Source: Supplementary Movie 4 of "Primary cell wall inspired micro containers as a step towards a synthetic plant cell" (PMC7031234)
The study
The authors build cell-free capsules, "plantosomes", as simple plant cell mimics. Each has an outer shell of cellulose nanofibres and pectin, with lipids (oleic acid/oleate and the phospholipids POPC and POPE) inside it. They vary the surrounding solution and watch the capsules. No living cells are present.

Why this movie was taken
It tests magnesium ions on capsules already brought to about pH 8.6 in 0.2 M ammonium acetate and 0.1 M NaCl ("expanded plantosomes"). MgCl2 solutions of 2, 5 and 10 mM were pumped through the chamber one after another at 200 µL/min, each for 45–60 min, at pH 8.60–8.69. Red is Rh-DOPE, a rhodamine-labelled phospholipid marking the lipid; the shell is not labelled. Confocal microscopy, apparently one red fluorescence panel. Scale bar 20 µm. Frame interval, and which frames match which Mg2+ concentration, are not given here. Text is printed on some frames; capsules may also be moved by flow.

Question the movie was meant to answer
Does adding Mg2+ change the shape, size or lipid arrangement of the capsules, and do all capsules respond alike?

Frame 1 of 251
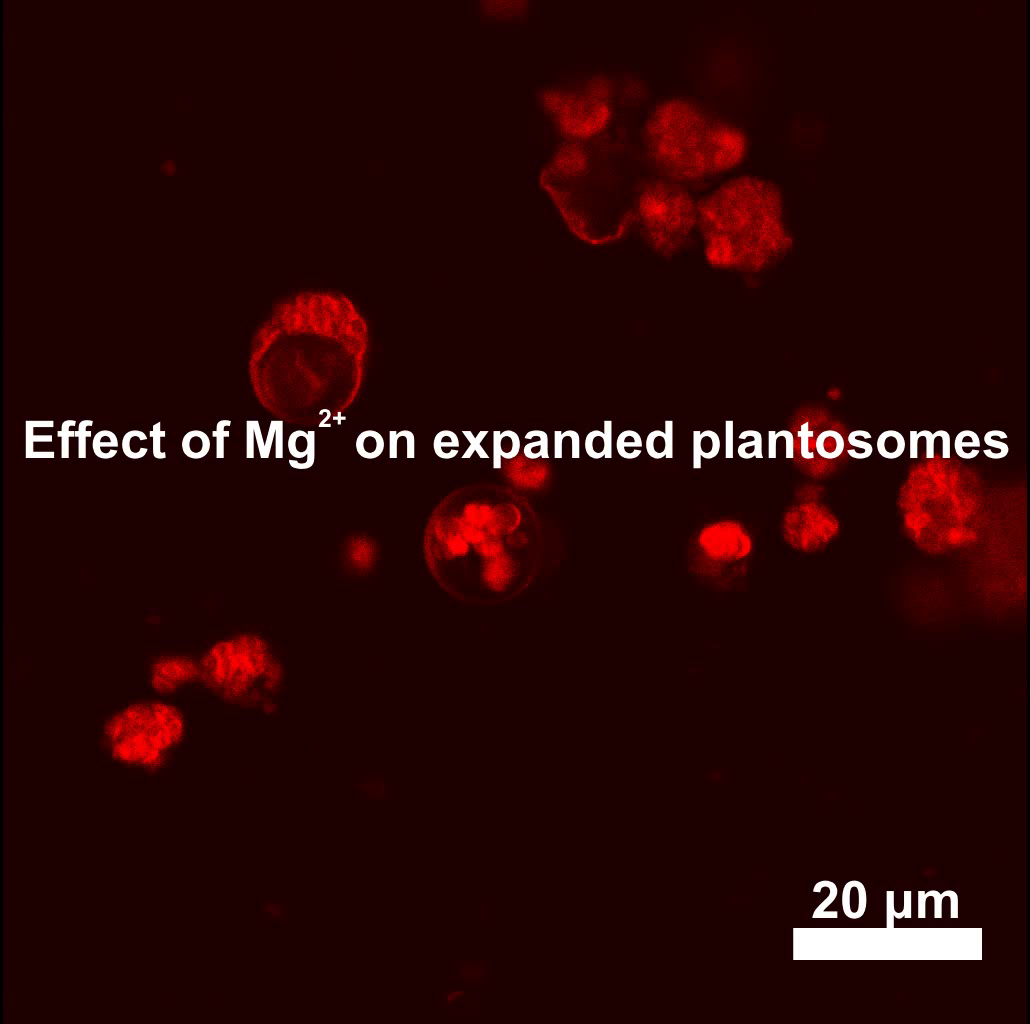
These plantosomes are cell-free capsules in which a porous shell of cellulose nanofibres and pectin stands in for the primary wall and encloses oleic acid/oleate with POPC and POPE. In other fatty-acid systems, oleic acid is about half ionised near pH 8–9. Pairing of its protonated and charged forms then favours bilayers over the oil droplets seen at lower pH, so lipid can hydrate, swell and spread as membrane. Mg2+ should bind oleate carboxylates, and more weakly those of pectin. It could therefore neutralise charge, bridge membranes, collapse or fuse them, or stiffen the shell; the experiment tests which, if any, occurs.

The capsules start in clearly different states. Rh-DOPE shows two about 12 µm across with lipid along a thin, rounded boundary, probably membrane lining the unlabelled shell. One holds a cluster of compact lipid bodies in a dim lumen; the other has a large, lipid-poor compartment beneath a dense, folded-looking lipid cap. In the upper cluster, another thin lipid contour is angular and incomplete, perhaps a slack or deformed membrane. Most others, roughly 5–10 µm, remain packed with granular lipid, so expansion was uneven before any response can be judged. The title does not establish whether Mg2+ has arrived yet.

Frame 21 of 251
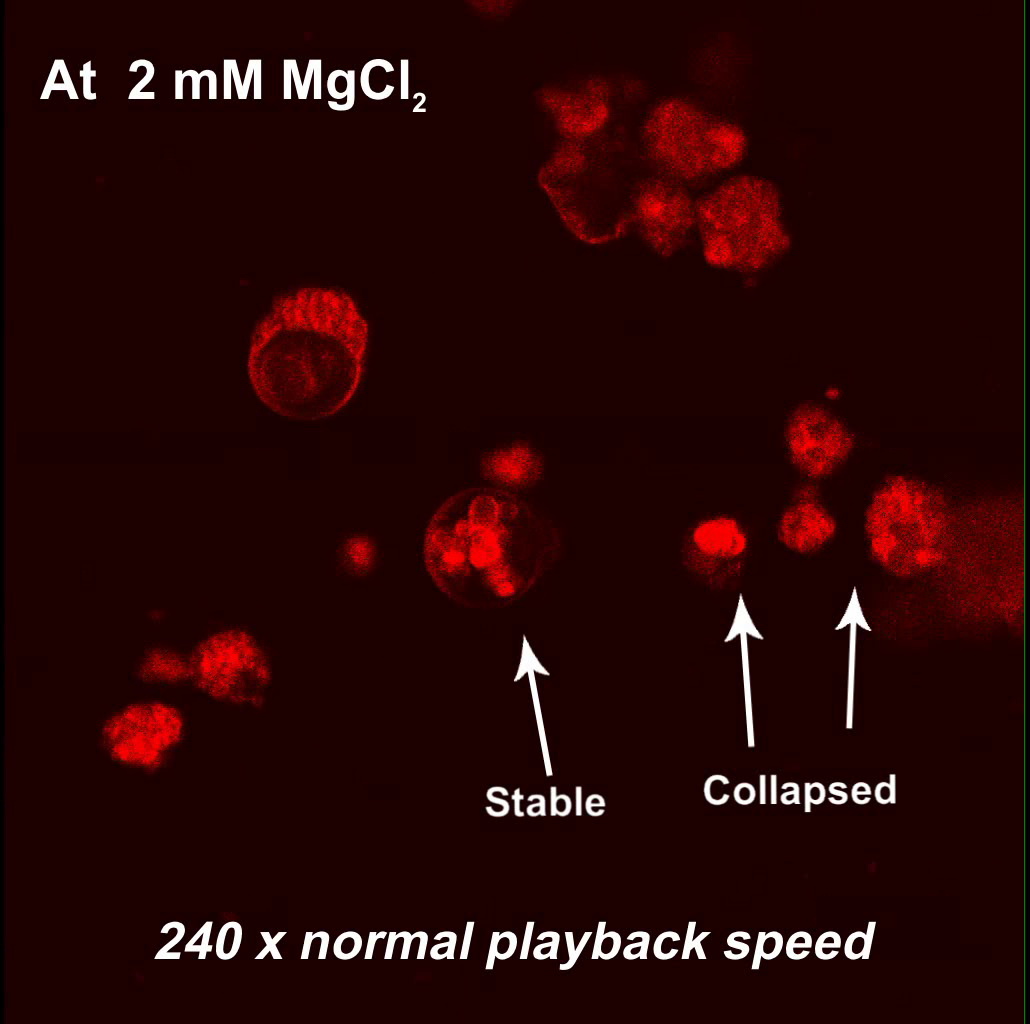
The plantosomes are now in 2 mM MgCl2, and the capsule marked "stable" keeps its round lipid boundary, still about 12 µm across. Inside it the Rh-DOPE-labelled bodies have regrouped, with a ring-like vesicle now at the top and a short chain below, so they remain mobile rather than locked into one aggregate. Slight rotation or a focus shift could add to this. The lipid-capped capsule also keeps its open compartment, and the angular contour persists.

The capsules labelled "collapsed" were already compact in the first view, so no collapse is seen here. My earlier reading of uneven expansion may therefore be wrong: some may have expanded and then collapsed before this sequence. If Mg2+ did that, it probably paired with oleate, reducing headgroup repulsion and drawing membranes together; differences in lipid load or shell could explain the survivors. The large granular capsule at the far edge moved about 4 µm toward its neighbours with little shape change, probably carried by flow.

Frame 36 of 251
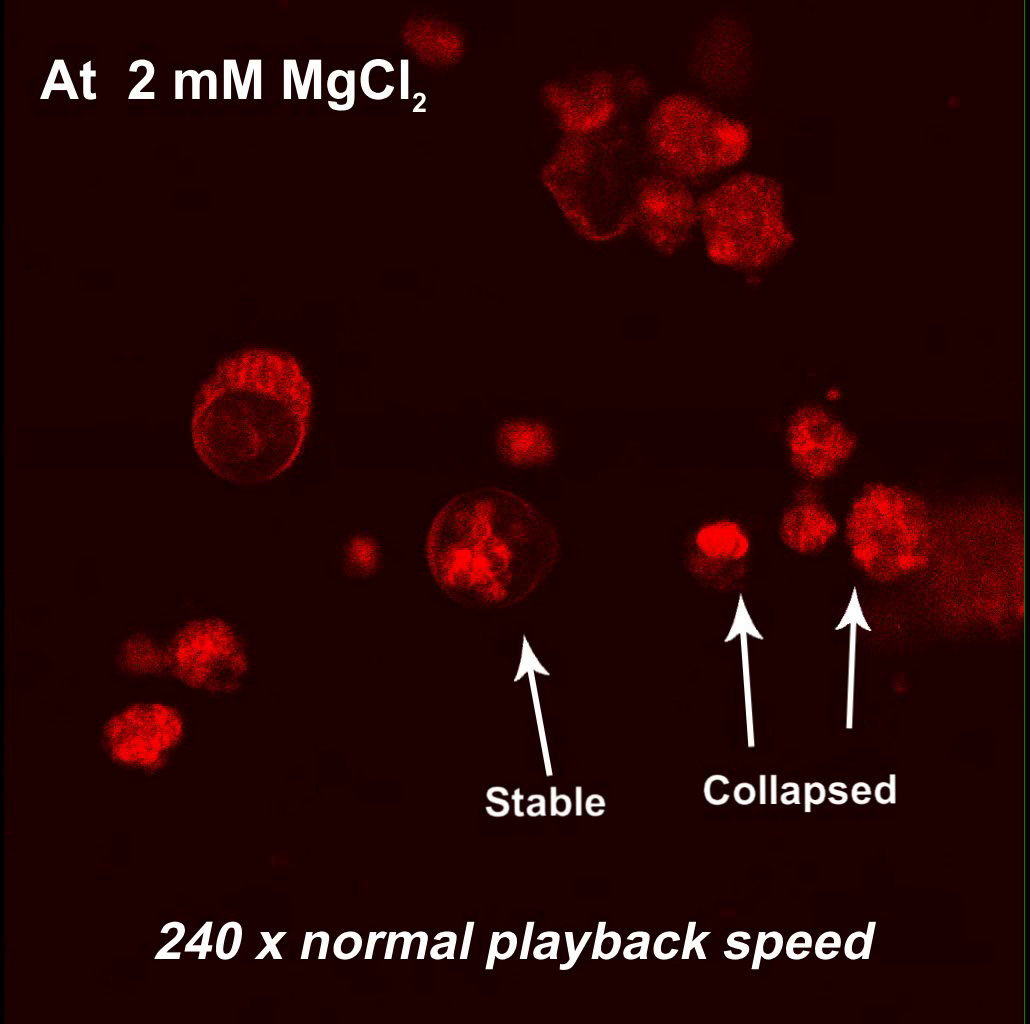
At 2 mM MgCl2, the expanded plantosomes are holding their form: none collapses here. The "stable" capsule keeps its round Rh-DOPE boundary, and only its faint side bulge recedes a little, from about 2 to 1.4 µm beyond the ring. Its lipid bodies repeatedly scatter and regroup, ending as a less distinct mass in the lower half. Such reshuffling inside an unchanging ring suggests a fluid lumen where Brownian motion carries bodies through the focal plane. Mg2+ has therefore not cross-linked the contents into a fixed aggregate, although fusion cannot be judged while bodies leave focus.

The lipid-capped capsule drifts about 9 µm, tilting one way and back, yet cap and compartment turn together, so the cap is firmly attached. Its compartment is not simply open, as I described it: a faint inner contour, with a short line that comes and goes, suggests a nested or folded membrane.

The small capsule above the stable one moves away, so the two are not firmly stuck together, whereas the upper cluster shifts as a unit. The large granular capsule moves about 2 µm closer to its neighbours, again probably by flow.

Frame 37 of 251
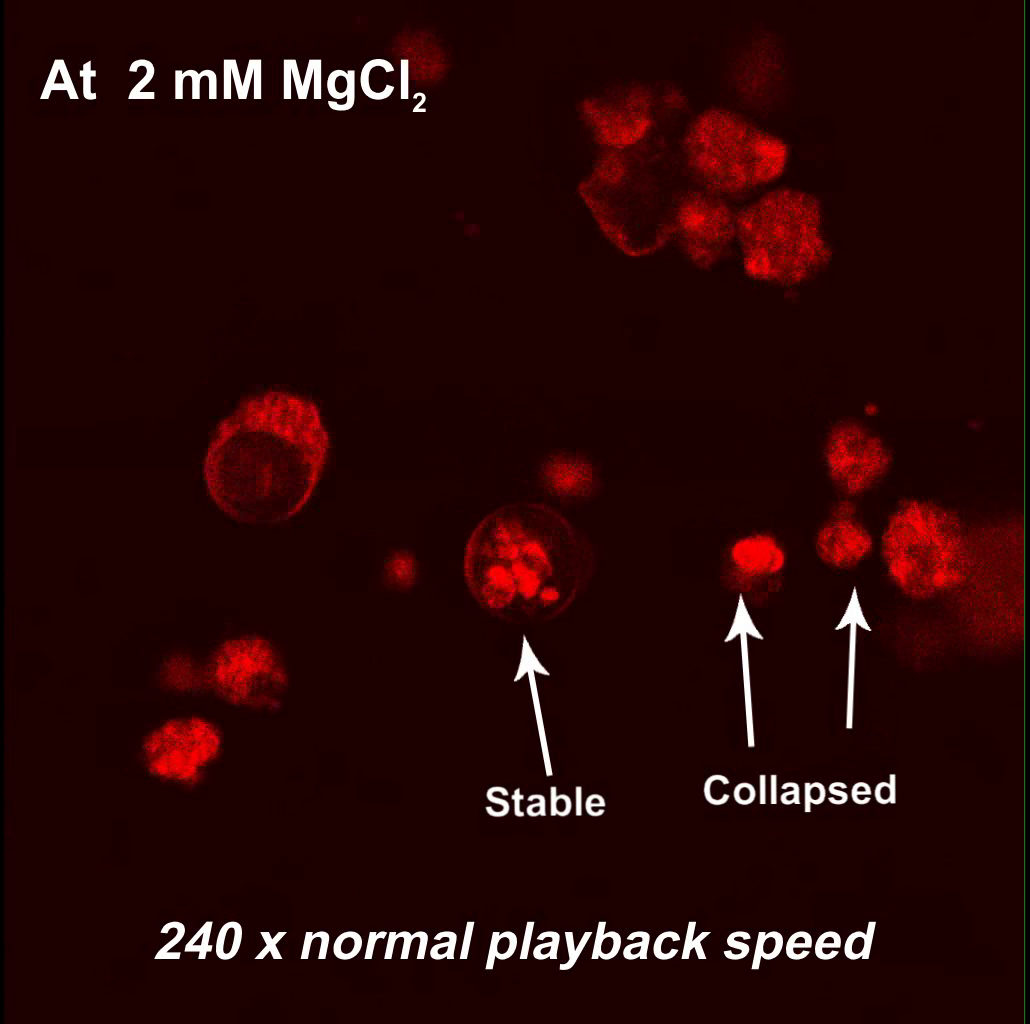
The expanded plantosomes still hold their form in 2 mM MgCl2. Nearly all capsules shift by the same 4 µm or so in this single step and keep their spacing, so the field or stage probably moved, perhaps across a gap in recording. This is not a Mg2+ response.

Against that common shift, the lipid-capped capsule moves about 4 µm on its own, cap and compartment together, and the small capsule settles closer to the stable one. These are probably loosely held, while the others may be stuck to the chamber floor or to each other.

The "stable" capsule's round Rh-DOPE boundary is unchanged, but its lipid mass now resolves into several separate rounded bodies. The blurred mass of the last frame was therefore probably a loose cluster seen partly out of focus, and Mg2+ has not merged it into a single aggregate. The faint inner contour of the lipid-capped capsule is now mostly a short line, so my nested-membrane reading stays tentative.

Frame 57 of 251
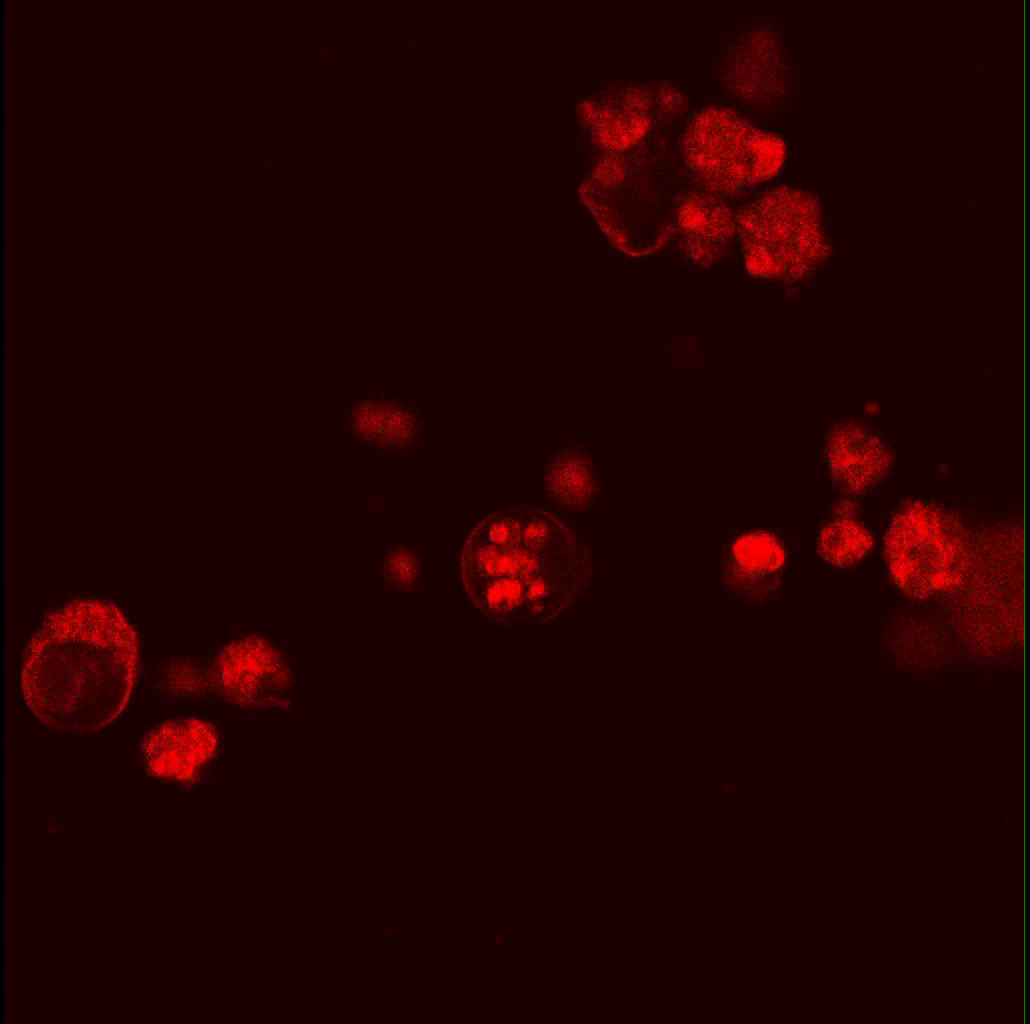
The lipid-capped plantosome is now travelling freely, about 30 µm, without losing its form. It meets the pair of granular capsules, slows and is deflected around them, then moves on without sticking, while they barely shift. A small granular capsule drifts in broadly the same direction, so flow is probably carrying unattached capsules past ones stuck to the floor. I had called the lipid-capped capsule loosely held; it is effectively untethered. Brief contact therefore did not produce lasting adhesion, which argues against strong Mg2+ bridging between these shells, although their lipids may never have touched.

Its size is about the same, and its cap tilts and rights itself with the compartment. The inner Rh-DOPE contour now reappears as a ring, strengthening the case for a nested vesicle or folded membrane.

The stable capsule keeps its round boundary while its lipid bodies spread into separate clumps, so they remain mobile and have not merged into one mass. The 2 mM label has gone, and nothing visible marks a new Mg2+ step.

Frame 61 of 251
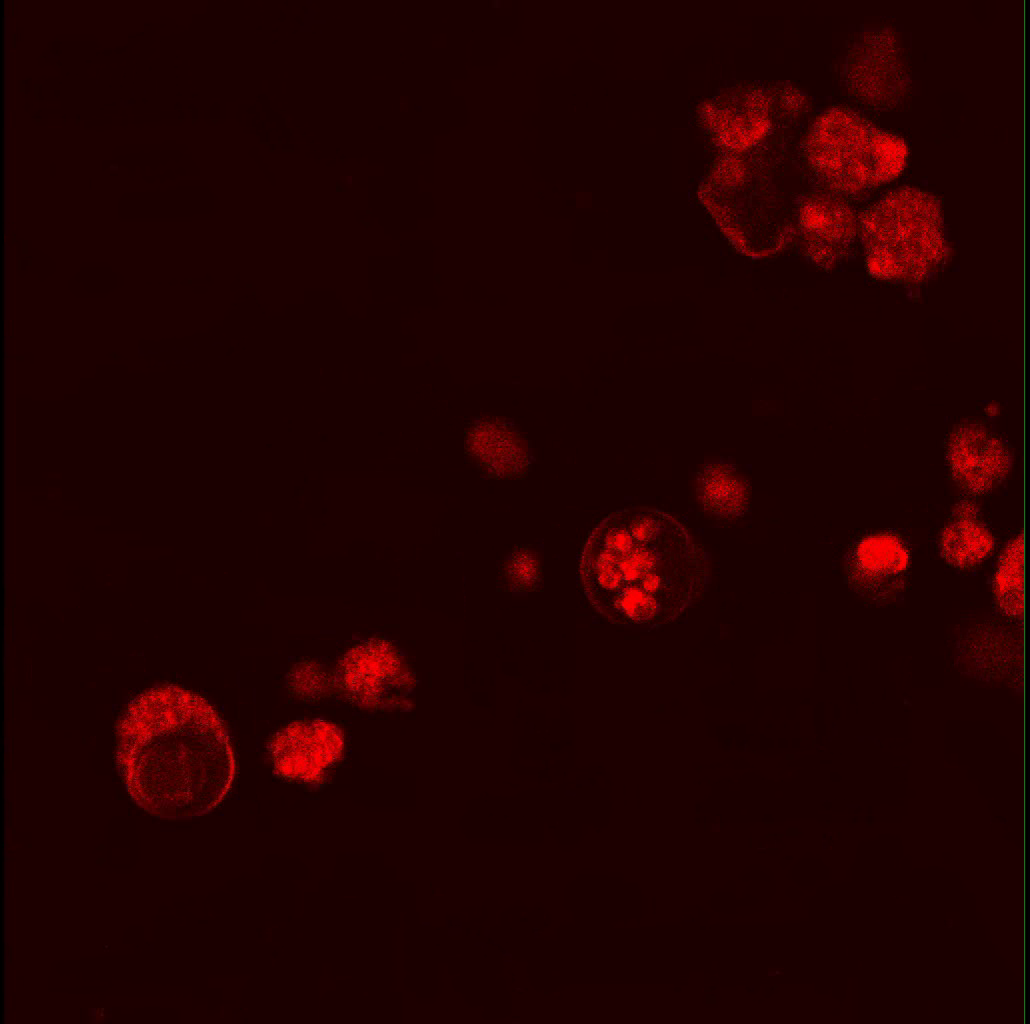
The expanded plantosomes still show no collapse or swelling, and a new Mg2+ step cannot be identified. Two abrupt shifts carry the whole population together by about 13 µm in total. The upper cluster keeps its arrangement and angular contour, so these are stage or field jumps, not capsule responses.

Relative to its neighbours, the lipid-capped capsule drifts about 10 µm past the granular pair, covering most of that early and then slowing, probably because local flow or floor contact changed. Its size and attached cap persist. The compartment keeps a clear Rh-DOPE boundary, while the ring inside it gives way to short lines. These may be a mobile vesicle or fold passing through focus; they do not establish membrane rupture.

The stable capsule keeps its round boundary and side bulge while its lipid bodies rearrange into a closer group of distinct, rounded bodies. They can therefore crowd together without visibly fusing. The small capsule nearby slides about 3.5 µm, mostly around the stable one, and the distance between them widens by only about 1.4 µm. It is mobile rather than firmly stuck.

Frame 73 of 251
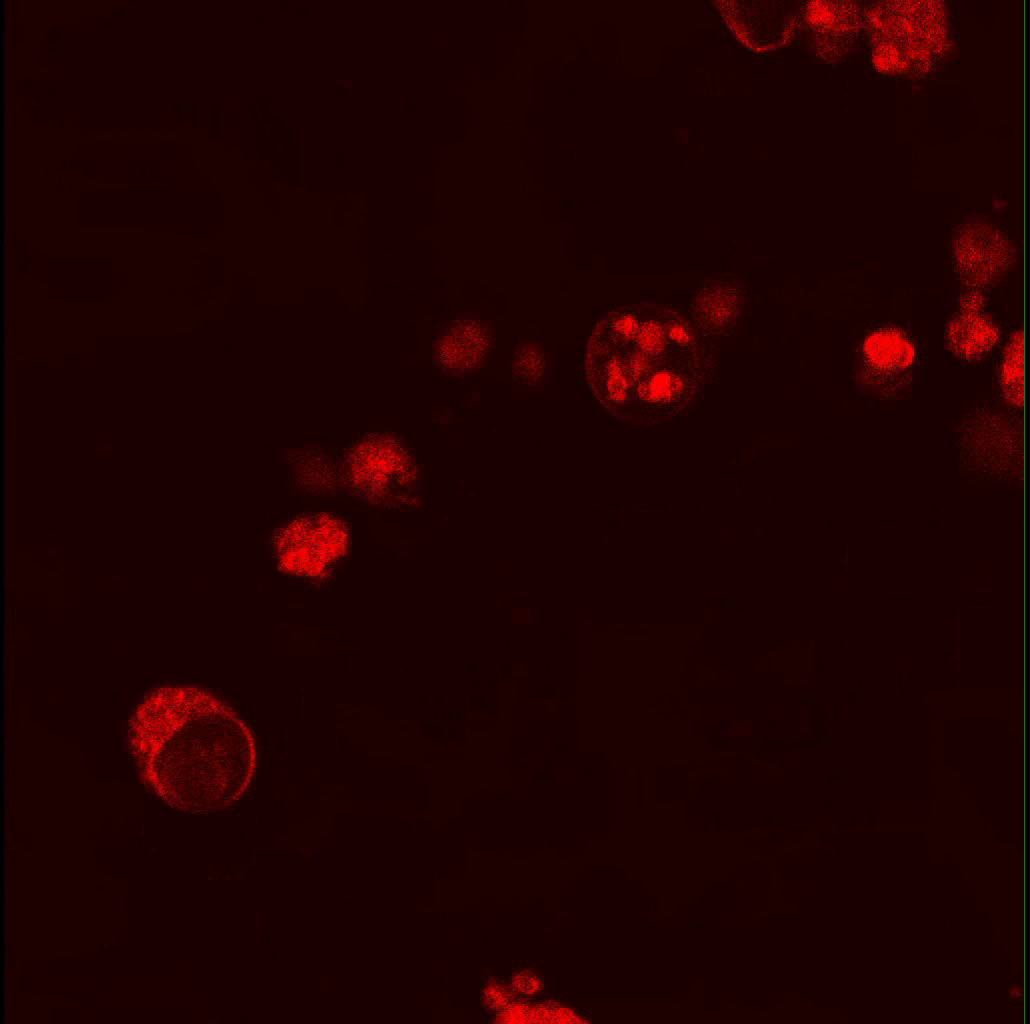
The loose plantosomes are being carried along while the expanded ones keep their form, so no Mg2+-driven collapse or fusion appears. Clear of the granular pair, the lipid-capped capsule drifts fairly steadily, about 20 µm relative to its anchored neighbours. A smaller granular capsule moves about 11 µm in broadly the same direction. This supports flow as the driver; differing height above the floor or surface drag could explain the unequal speeds. A final abrupt jump of about 20 µm shared by all is a field move, perhaps to follow the drifting capsule.

The lipid-capped capsule tilts but keeps its cap and rounded compartment. Its inner line sharpens and then gives way to haze, as a mobile fold passing through focus would.

In the stable capsule, the crowded lipid bodies disperse again across the lumen within an unchanged boundary. Their grouping was therefore reversible, which argues against strong Mg2+ bridging between them. The small neighbour moves back about 2 µm to its edge; a loose tether or local flow could explain this.

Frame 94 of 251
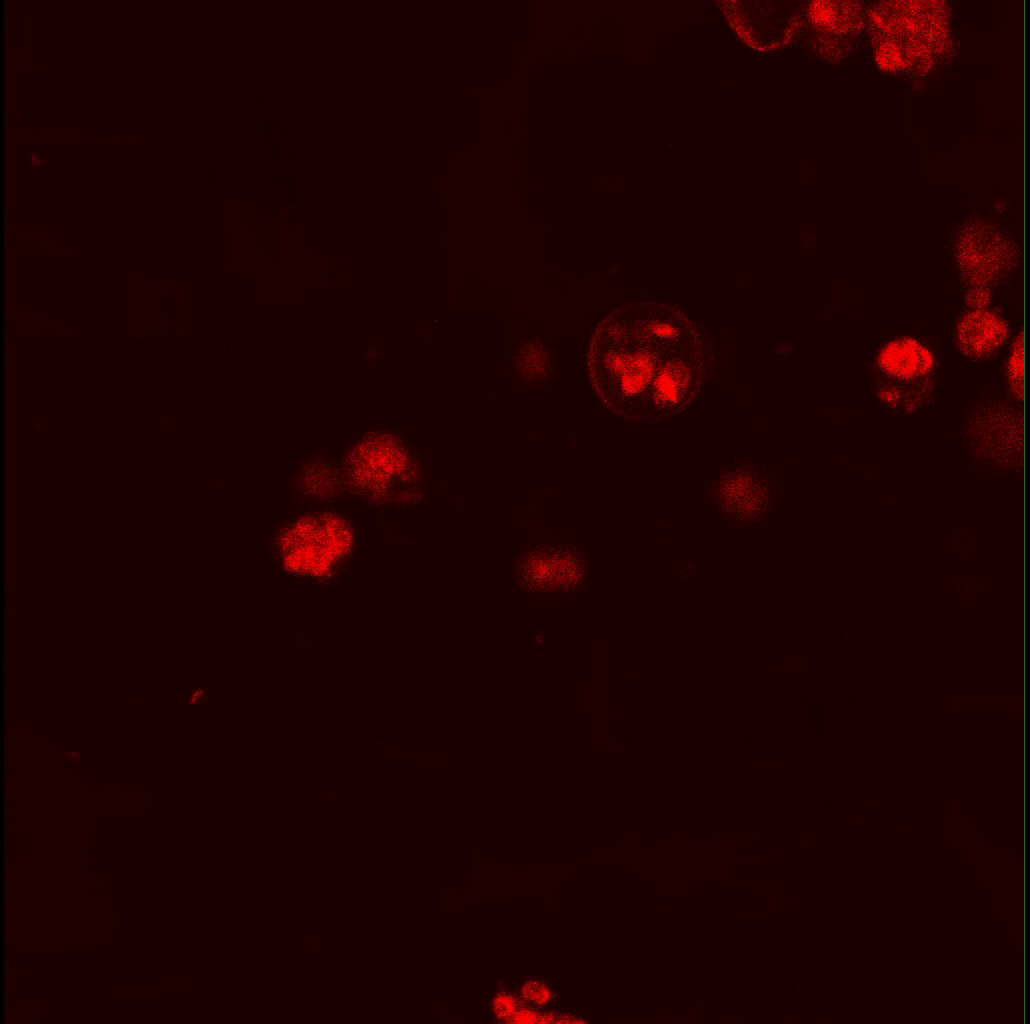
The loose plantosomes keep being swept along while the attached ones hold their form, so a Mg2+-driven collapse is still not evident. The lipid-capped capsule drifts steadily out of view with its cap, compartment and Rh-DOPE boundary intact, so its later response cannot be followed here.

The stable capsule's small neighbour skirts its edge and then leaves, ending nearly 20 µm from its starting point. The possible loose tether I proposed either released or never existed. Another small granular capsule travels about 25 µm, passes along the granular pair and continues without sticking. Both paths again favour flow and argue against strong Mg2+ bridging between shells.

Inside the stable capsule, the scattered lipid bodies gather into about three larger clumps beneath an unchanged round boundary. They may be clustering or starting to merge, but earlier groupings dispersed, so fusion is not established. The bright compact capsule to its right shifts about 2 µm and shows smaller bodies beneath its main lipid mass, probably revealed by a slight roll.

